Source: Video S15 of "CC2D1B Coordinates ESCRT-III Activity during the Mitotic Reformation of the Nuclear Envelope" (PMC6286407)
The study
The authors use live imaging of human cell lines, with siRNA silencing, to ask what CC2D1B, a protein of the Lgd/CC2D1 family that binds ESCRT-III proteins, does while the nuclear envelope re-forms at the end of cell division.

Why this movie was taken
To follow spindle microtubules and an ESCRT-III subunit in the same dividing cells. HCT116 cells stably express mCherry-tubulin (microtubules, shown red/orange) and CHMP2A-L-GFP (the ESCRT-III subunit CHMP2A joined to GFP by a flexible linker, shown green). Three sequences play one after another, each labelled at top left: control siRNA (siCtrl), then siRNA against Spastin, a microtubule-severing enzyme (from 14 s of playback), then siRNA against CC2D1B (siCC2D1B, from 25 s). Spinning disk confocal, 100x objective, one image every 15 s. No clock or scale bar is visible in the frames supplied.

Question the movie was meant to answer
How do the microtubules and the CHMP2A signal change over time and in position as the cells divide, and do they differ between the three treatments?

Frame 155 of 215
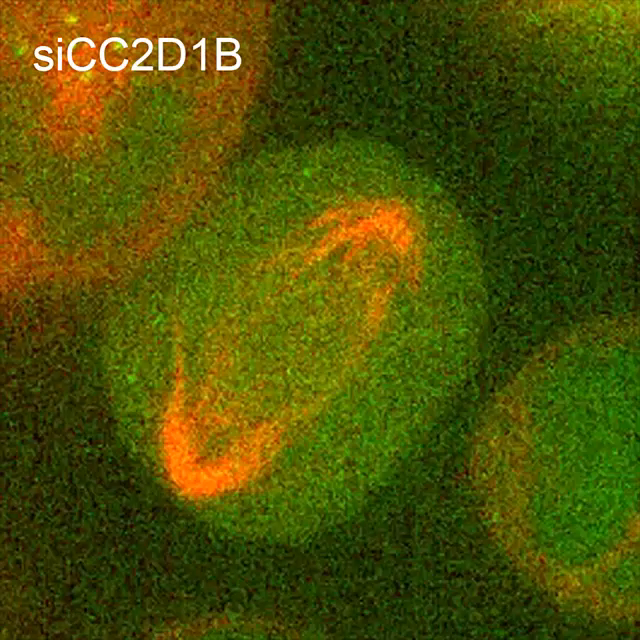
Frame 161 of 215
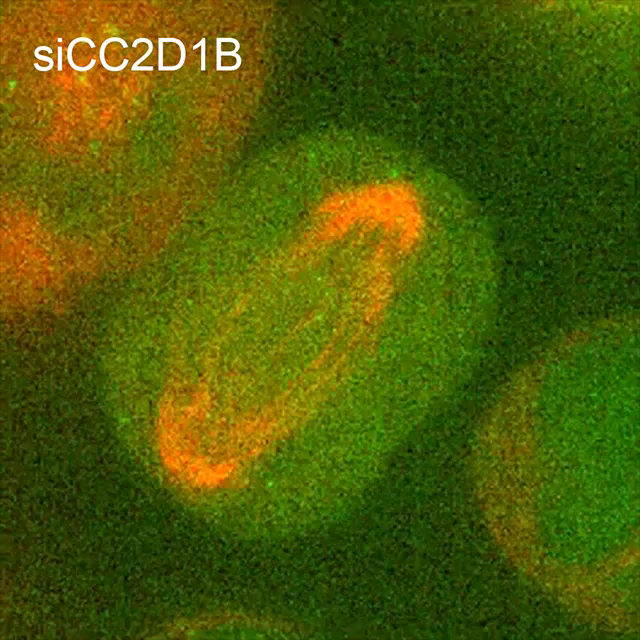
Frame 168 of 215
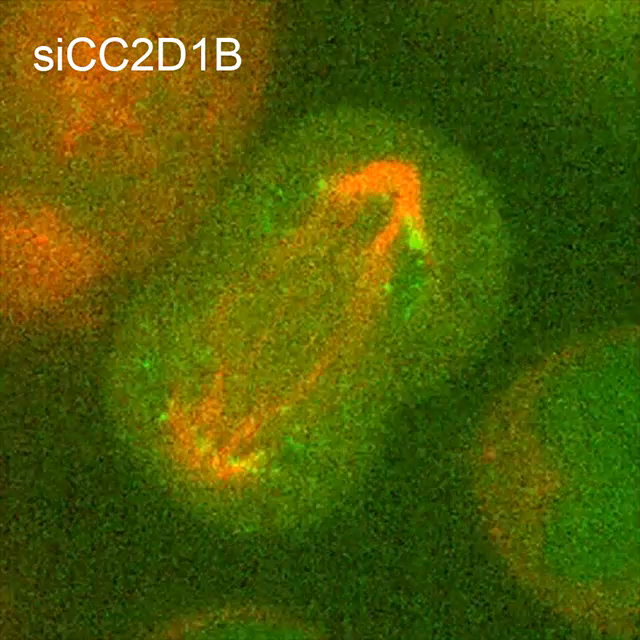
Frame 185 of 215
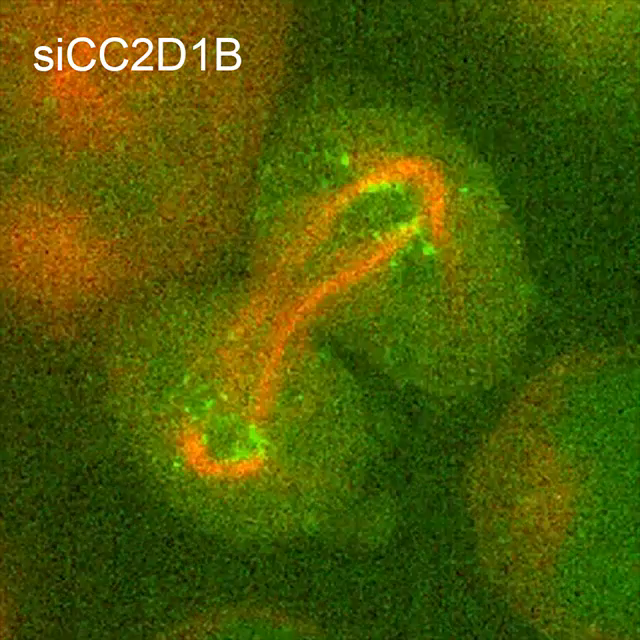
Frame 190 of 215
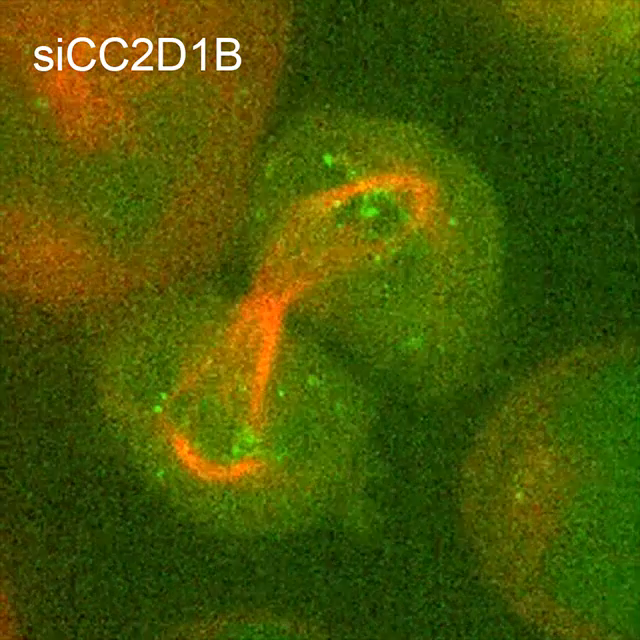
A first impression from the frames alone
Loss of CC2D1B may change where CHMP2A first assembles, not only when. In the Spastin-depleted cell, the first clear foci sit to either side of the spindle, away from dense microtubules, and later foci lie closer to the axis. In the CC2D1B-depleted cell, a bright cluster forms early at a polar bundle tip. By frames 172-178 CHMP2A makes a near-continuous arc across the lower polar array and streaks overlapping microtubules in the upper one, though some flank foci are also present. The envelope normally covers the chromatin rim before the spindle-pierced core, so early core-like loading could mean ESCRT-III assembles on or near microtubules before membrane is ready. The summary treats the phenotype mainly as a timing shift.

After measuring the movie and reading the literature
CHMP2A arrives early; no moved start shown
In the CC2D1B-depleted cells examined, the membrane-sealing protein CHMP2A appears earlier in division, but its first spots fall within the range of places seen in control cells; whether they form on microtubules or on membrane could not be tested in this movie.

The first reader saw CHMP2A beside dense polar microtubules in a CC2D1B-depleted cell, flank foci in other cells, and suggested that first assembly moves onto microtubules ahead of membrane. The decisive test, CHMP2A with tubulin and membrane in 3D, cannot be run on these movies.

The foci are real: bundle-tip cluster and lower arc stand out in green alone, and dense poles give nothing before onset. They are early: in the one CC2D1B-depleted cell the furrow is barely formed at onset, in the other two it is well advanced.

The contrast in place does not hold against the control. Control foci start at 22-24, before the frames the reader compared, and in 1 of 2 halves at a polar bundle tip. Aligned to onset, distance from the axis is 44 and 44 px in control and 35 and 51 px after depletion; tubulin under the foci is 0.56 and 0.38 against 0.67 and 0.42. The Spastin cell has the lowest values (0.28, 0.30). The lower depleted half is the most axial of six (57% of foci within 25 px of the axis, against 25% and 33% in control), and that cell shows no later inward sweep. These points favour the reader but come from one cell.

Labelled chromatin gives a wider check. First foci lie at 0.57-0.94 of the plate half-length in six depleted plates (three cells) and 0.38-0.97 in eight control plates (four cells): 6 of 6 fall within the control range. CHMP2A after depletion starts at 0.87 and 0.76 (one cell). CHMP4B in mmc11 starts further inward than its control in 2 of 2 plates (0.58, 0.57 against 0.70, 0.79). Two CHMP2A control plates start inward (0.39, 0.38), so starting place varies among controls. Later inward movement is seen in 6 of 6 depleted and 7 of 8 control plates. In two depleted cells with Emerin or Sec61b, early CHMP4B lies mostly on membrane by eye, with some spots off a clear line.

The source paper reports early arrival and lower envelope closure but, in what I could open, no first-focus position. Its Figure 6E compares treatments at equal times, thus at different ESCRT stages. Elsewhere CHMP7 assembles at the envelope without microtubules.

I read this as a timing shift with no demonstrated change of place (75%). That dense early microtubules raise the overlap is inference. A small inward widening is not excluded (10%). An onset-aligned 3D count of first CHMP2A foci against membrane and microtubules would settle it.

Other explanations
1. True relocation to the core or to microtubules before membrane (about 10%). For: 1 of 2 main-movie halves, 2 of 2 mmc11 plates, no inward sweep in the main cell, some mmc15 spots off a clear membrane line. Against: 0 of 6 siCC2D1B plates start inside the innermost control, 0 of 2 CHMP2A plates in mmc12 start inward of their control.
2. Projection or optical section, foci above or below microtubules. May add to any explanation; untested. The Methods passage on recruitment movies mentions no z-stack. It should act in all treatments, so alone it does not explain a difference.
3. Cell-to-cell geometry: the siSpastin cell, the reader's main comparison, has the lowest tubulin overlap in 2 of 2 halves (0.28, 0.30). Plausible, untestable with one cell. The paper reports negligible effect of Spastin loss on CHMP2A dynamics (timing).
4. Bleed-through or saturation (below 2%): no foci at dense poles before onset.

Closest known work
Nearest, opened: PMC6286407 (source). Same: early ESCRT-III with incomplete envelope after CC2D1B loss. Differs: no score of where first foci lie.
PMC8324300 (passages opened): CHMP7 assembles at the envelope with normal kinetics in nocodazole, usually synchronously round the chromatin, in some cases enriched on the spindle-facing side. Differs: CHMP7, not CHMP2A; no CC2D1B loss.
PMC12607486 (passages opened; review): says CC2D1B controls ESCRT-III accumulation; no changed site in the passages seen.
PMC5069351 (not opened; listing only): CHMP7 membrane binding.
Left as new: nothing established; only an untested possibility of a slightly wider starting zone.

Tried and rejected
Bleed-through and saturation as the source of foci. The reader's control frames 25-31: after onset, so each half was aligned to its own onset. Furrow width failed (zeros) from about frame 183 in siCC2D1B and is unused there. Puncta outside the envelope zone, including a bright one near the lower control pole at 18-22, were excluded. H2B segmentation late in mmc12 fragmented; only the near-onset window was used. No test against random placement was run, and no significance is claimed. HeLa frames are 10 s and HCT116 frames 15 s apart, so frame windows differ in seconds. Membrane overlap in mmc15 was not measured. mmc14 has no chromatin marker and was not measured.

